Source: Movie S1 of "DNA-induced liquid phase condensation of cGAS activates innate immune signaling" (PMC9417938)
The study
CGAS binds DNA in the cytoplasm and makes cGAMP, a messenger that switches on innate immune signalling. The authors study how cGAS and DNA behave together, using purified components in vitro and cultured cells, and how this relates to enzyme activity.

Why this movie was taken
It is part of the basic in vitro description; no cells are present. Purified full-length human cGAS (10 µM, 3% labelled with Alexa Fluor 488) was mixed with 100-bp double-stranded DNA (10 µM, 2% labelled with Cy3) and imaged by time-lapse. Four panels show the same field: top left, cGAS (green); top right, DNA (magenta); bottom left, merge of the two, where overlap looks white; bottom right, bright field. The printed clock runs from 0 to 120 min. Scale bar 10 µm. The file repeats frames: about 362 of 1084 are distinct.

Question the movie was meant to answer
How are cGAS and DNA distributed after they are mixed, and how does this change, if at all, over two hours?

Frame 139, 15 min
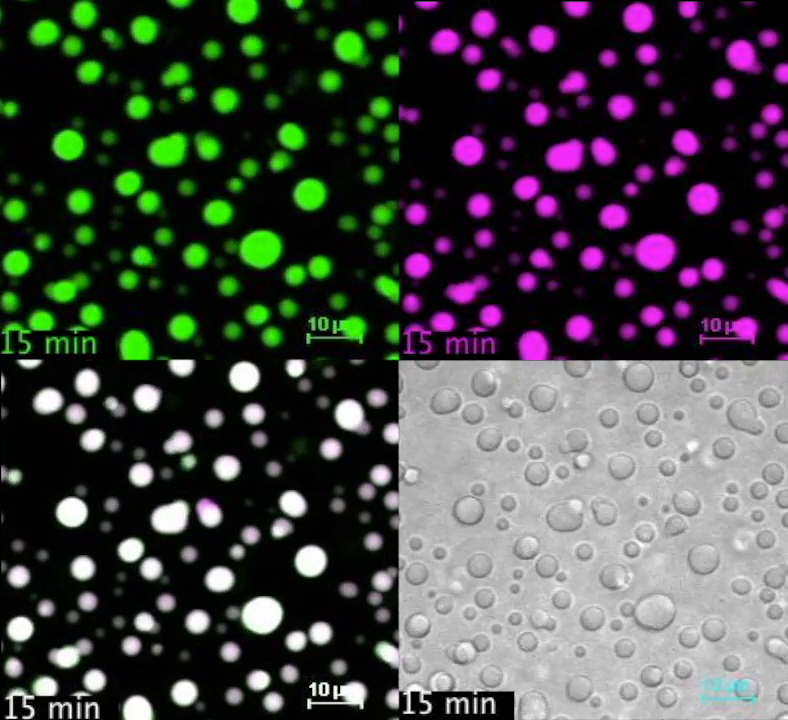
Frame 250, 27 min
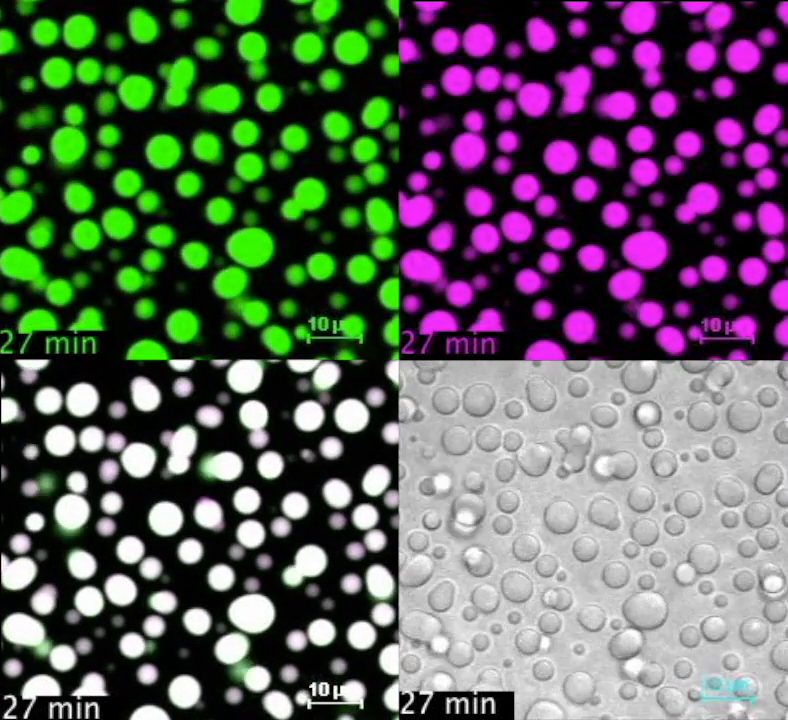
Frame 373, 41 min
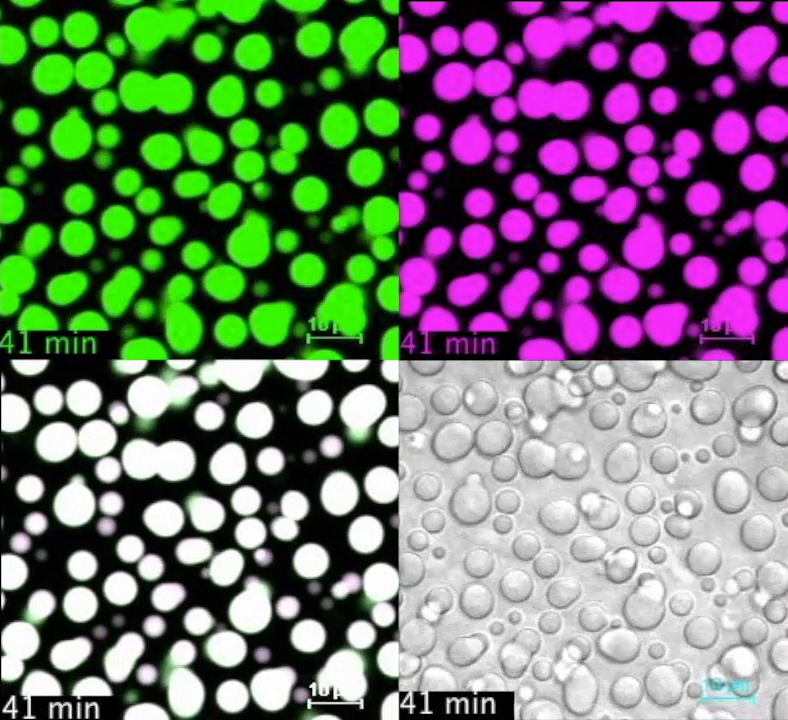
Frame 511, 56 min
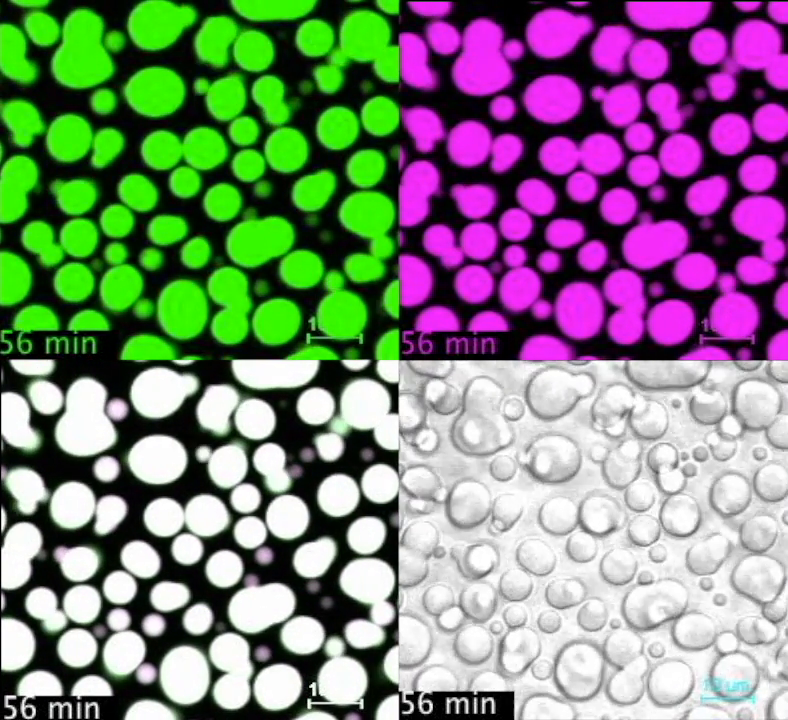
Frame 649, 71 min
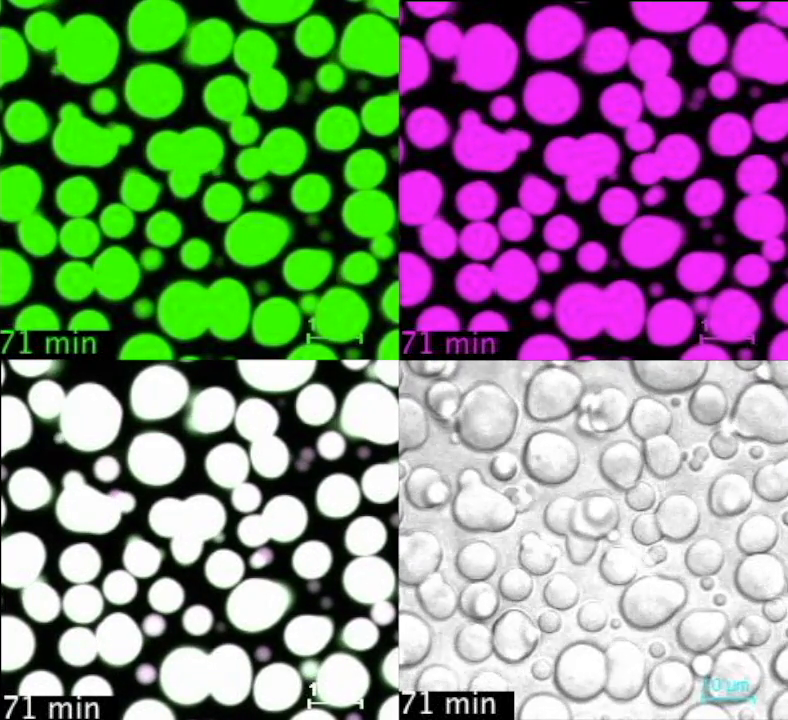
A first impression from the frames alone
The cGAS-DNA liquid slows more than tenfold with age, yet fusion never stops. Seen: small mergers round up within 1-3 min early on, while late pairs keep waists, notches and oval outlines for tens of minutes. In the notes, relaxation time per µm of diameter rises from about 0.25 min at 7-8 min to about 3 min after 76 min, so size alone does not explain it. Drops that arrive late, with little time on the glass, are also slow to be absorbed, which hints that all the material ages from mixing, including drops still in suspension. Inference: cGAS-DNA contacts rearrange and last longer, so the network thickens without setting in two hours. Glass adhesion, flattening, or falling surface tension could mimic this.

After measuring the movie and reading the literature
Ageing cGAS-DNA drops merge ten times slower
In one field of one movie, merged drops of the DNA sensor cGAS and DNA took about ten times longer, for their size, to become round after 85 min than in the first 25 min after mixing, yet all 16 measured late rounding events were still slowly moving toward round.

What cannot be tested comes first. There is one movie and one field, with no suspended-drop fusion and no non-adhesive plate. The slowing is seen; the cause is inferred.

cGAS and DNA form drops that land on the plate, touch and merge. A merged pair starts elongated and rounds up under surface tension. For a simple liquid the time needed grows with drop size, so time divided by diameter reports viscosity over surface tension. In the first 25 min this is steady, 0.35-0.38 min per µm (53 events). It climbs to 0.85 at 35-50 min, 1.07 at 50-65 min, 2.8 at 65-85 min and 3.7 after 85 min (10 events at 7 positions). This is about tenfold. In drops matched for size the slowing is 3.3- to 3.6-fold over the shorter spans available, and size scaling is only roughly linear, so the tenfold depends partly on the normalisation.

All 16 compact events after 65 min were still rounding. The last three were very slow, and compact shapes exclude deeply necked pairs, one of which had not halved its shape defect in 26 min. 'Fusion never stops' therefore holds for compact drops only.

Does the material age, or does the plate hold it? I estimated how long each drop's volume had been in the imaged plane. Within narrow residence ranges, later drops are slower in 3 of 4 bins; the youngest bin (2-5 min) is not significant (p=0.11). At matched clock, residence has no significant effect in 6 of 6 bins. Against this, residence had an effect at 20-40 min, slower drops tended to be longer settled after 35 min, and residence and clock are strongly correlated. Two of two late arrivals stayed as knobs until the end, while two of three early ones halved their shape defect within 40 s; the late knobs share one old host. Ageing before settling is thus about even odds.

The main idea is already in the source paper. FRAP at 30 min, 1 h and 2 h falls from about 93% to 33% for cGAS at 37 C, and the authors call the drops gel-like. FRAP does not depend on surface tension, which argues against tension alone. Figures S2 and 3 show no fusion timing. What is left as new is the rounding-time curve and the continued flow of compact late drops. Reduced fusion with age is known elsewhere.

Best reading: an ageing, still-flowing liquid, about 75% likely. Longer-lived cGAS-DNA contacts remain untested. Fusing suspended drops of known age in optical tweezers would decide it.

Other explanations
1. Larger drops only. Against: 3.3-fold and 3.6-fold slowing in size-matched drops. Late size range has no early partners, so size may add to the tenfold. About 4% as sole cause.
2. Glass adhesion or contact-line drag growing with residence. For: 20-40 min residence term and trend after 35 min. Against: wells coated with 20 mg/ml BSA; clock rise within 3 of 4 residence bins and no significant residence effect at matched clock. About 10% as main cause, 40% as contributor.
3. Falling surface tension. Fusion alone cannot separate it. Against: FRAP, which does not depend on surface tension, slows too. About 6%.
4. Light-driven crosslinking, as dose grows with the clock. Against: FRAP at set ages shows the same loss, though earlier light exposure of those drops is not stated. About 5%. Not testable here.
5. Crowding, blur overlap or stacked drops read as unfinished mergers. For: the first pair-merger detector was full of these after 35 min. Against: compact ovals and bright-field necks.
6. Temperature or buffer drift: movie temperature not stated in the passages read; not testable.

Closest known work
Nearest, opened: PMC9417938 (source). Same: same sample, loss of fluidity over 2 h by FRAP, called liquid-to-solid. Left as new: the rounding-time curve against age, the flat first 20 min or so, and that compact late drops still round.
PMC8924231 (opened at passages): simulations of maturation competing with coalescence; cites experiments where matured condensates fuse less and recover slowly after bleaching. Same phenomenon in general; not cGAS.
PMC11759064 (opened at passages): simulations; short-lived stickers give a Maxwell fluid, long-lived ones a solid; cites Jawerth et al., the nearest concept, whose original I could not open.
PMC8450086 (opened at passages): KicGAS-DNA FRAP at one age.
PMC8943206 (opened at passages): PCBP2 and cGAS condensation; no fusion times in those passages.
PMC8514506 and PMC9156751 (abstracts only): fusion set by shear relaxation; ageing and arrest of Dhh1 condensates.
Ten searches found no cGAS-DNA fusion time against age, in open titles and abstracts only.

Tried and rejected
Automatic two-drop merger detection with 1/e times: usable before about 37 min, then mostly touching or interrupted drops, so replaced by compact ovals. Automatic absorption of freshly arrived drops: 7 cases, none after 60 min; after 15 min too few or censored to compare, so two late arrivals were followed by hand. Check for bias from dropping non-relaxing events: only 2 of 132 dropped, both before 25 min; including them does not change the trend. Power law in time fitted worse (R2 0.16) than exponential (0.52) or lag then exponential (0.59). Fluorescence inside drops not used: display saturated.

